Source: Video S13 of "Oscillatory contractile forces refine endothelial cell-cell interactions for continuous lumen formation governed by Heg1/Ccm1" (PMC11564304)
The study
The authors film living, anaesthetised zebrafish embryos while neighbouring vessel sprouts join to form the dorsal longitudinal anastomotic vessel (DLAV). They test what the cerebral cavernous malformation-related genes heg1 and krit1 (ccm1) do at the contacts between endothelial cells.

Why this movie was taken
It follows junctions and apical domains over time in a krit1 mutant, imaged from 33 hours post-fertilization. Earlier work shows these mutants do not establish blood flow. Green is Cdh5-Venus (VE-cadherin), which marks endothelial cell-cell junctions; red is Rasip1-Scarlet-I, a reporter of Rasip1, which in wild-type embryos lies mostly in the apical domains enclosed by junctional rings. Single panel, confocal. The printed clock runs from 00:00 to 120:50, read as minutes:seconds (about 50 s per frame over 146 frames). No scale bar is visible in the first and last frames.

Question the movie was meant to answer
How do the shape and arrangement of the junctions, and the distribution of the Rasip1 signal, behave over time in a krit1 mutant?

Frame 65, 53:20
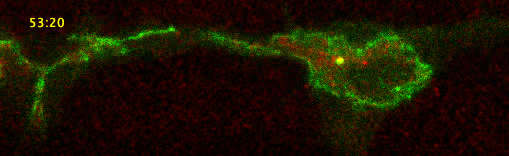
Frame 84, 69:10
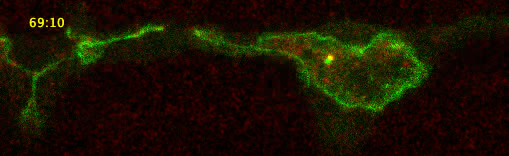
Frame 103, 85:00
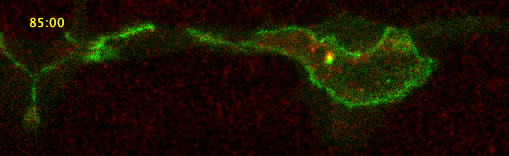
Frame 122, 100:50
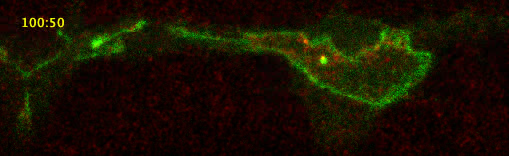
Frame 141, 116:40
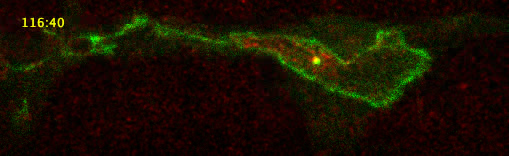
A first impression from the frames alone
A three-way junction assembles, holds for about 40 min, then loses only its stalk limb. Seen: VE-cadherin fills the vertex from about 44 min, and it is sharp by 53:20. The stalk ring first narrows to a single line, the line thins just below the vertex from about 96 min, breaks by 100:50 and retracts, and the two remaining borders smooth into one curve. That relaxation supports a real loss of pull at the vertex rather than dimming alone. Established: stalk cells detach at tricellular contacts in rasip1 mutants (PMC8380458). Inference: krit1 loss may weaken such vertices through poor junctional Rasip1. The prior collapse of the stalk ring may also concentrate load on one thin contact.

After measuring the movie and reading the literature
A stalk junction leaves a three-way vessel contact
In one sprout of one krit1-mutant zebrafish, the cell junction in a vessel stalk meets the junction of the vessel above for about an hour and then withdraws from it, with no visible break in the vessel itself; why it withdraws was not tested.

What cannot be settled comes first. This movie has no membrane label, ZO-1 or depth information, and there is no sibling count. The cells at the vertex, and any role of krit1 or Rasip1, remain untested. The finding rests on one vertex in one embryo, and none of five other movies shows the same join-then-break.

The event itself is in the pixels. In the left sprout the stalk junction meets the DLAV junction in a Y, and only the stalk limb is lost. Neck contrast falls from 46 to 7 between frames 101 and 125, a gap appears at frame 119 (about 98 min), and it reaches about 30 pixels, 5-6 um. The neighbouring arc barely dims, the ends move apart, and the DLAV is vertically stable. Late dimming and a leftward sway of the stalk make the last part of the retraction less certain.

By eye, the stalk ring is separate from the DLAV at the start, which would make the Y a temporary merger of 53-58 minutes. My automatic detector did not confirm that first gap, so this is likely but not shown. Green cell signal persists across the later gap at more than ten times the outside level, though it declines somewhat on the axis and only one side of the outline was measured. I see withdrawal of a junction line and no sign of the vessel cord parting. Separate rings with a junction-free segment between are ordinary anatomy here and appear in krit1 Video S8.

Pull at the vertex is partly supported. The V narrows from about 130 to 103 degrees while joined and reaches 142 later, but unevenly, and the opening takes about 20 minutes. The neck also fades slowly. That favours remodelling over sudden failure under load.

Neck red is near flank level before the gap, but both colours decline, so a Rasip1 cause is not shown. Wild-type Video S1 offers only a partial parallel: a stalk limb thins, shortens into its vertex and leaves a smooth curve. Its lower gap was already present, so it is no proof that wild-type contacts break.

Fig 6D shows the before and after without marking this vertex. The nearest opened paper, PMC8380458, already reports junction detachment in ccm1 and heg1 morphants; pruning gives the same outcome elsewhere. What remains new is one contact formed and then lost at the DLAV end.

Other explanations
1. krit1-dependent weakness of a tricellular vertex through poor junctional Rasip1: about 20%. For: ccm1 and heg1 morphants show junction detachment and delocalised Rasip1 (PMC8380458); neck red is near flank level before the gap. Against: red is not separable from general loss; 0 of 1 other krit1 and 0 of 2 heg1 movies repeat it; no sibling count. The wild-type S1 parallel speaks only weakly against it. This is a claim about cause and could coexist with the main explanation.
2. Junctions overlapping in projection, never a true vertex: about 12%. For: projection, no z data, stalk sway and late dimming. Against: V angle changes while joined and opens after the gap, though noisily.
3. Focus, bleaching or VE-cadherin loss on an intact border: about 5%. For: dimming after f125. Against: localised gap at f119-125 with bright arc and stalk; ends move apart.
4. Physical parting of the vessel cord: about 3%. Against: green persists across the gap. One partner letting go inside a still continuous cord is not excluded and belongs with rival 1.

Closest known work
Nearest: PMC8380458 (passages opened). rasip1 mutants lose tricellular junctions at the dorsal-aorta end, giving unicellular vessels; ccm1 and heg1 morphants also show junction detachment in intersegmental vessels (Fig 8A, read as text). Same: junction release in this pathway. Left as new: the dorsal (DLAV) end, a krit1 mutant, and a contact that forms and is then lost, in one event.
PMC4401649 (passages opened): in pruning, continuous junctions resolve into two contacts with a junction-free segment. Same outcome in other vessels.
PMC4610218 (passages opened): T-shaped tip cells with a separate ring to the stalk; normal anatomy.
PMC4401640, PMC3795766 (abstracts only): regression as anastomosis in reverse; multicellular to unicellular change.
PMC11564304 (source, opened): above.

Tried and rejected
Global dimming as sole cause of the neck gap: rejected. Vertical drift: rejected for f121-136. Frozen frames: none. First angle trace before f68 followed the stalk; refit in a check, where pre-contact values scatter (141-169 deg) and are unused. Initial gap: automatic measurement failed to confirm it. Gap lengths of 4-6 px at f131-137 in a check disagree with 20-25 px; the a check run probably started at a later row (gapStart 16-20), splitting one gap. Rasip1 drop as specific cause: not separable. Wild-type S1 as a matched break: withdrawn, prior join not shown.

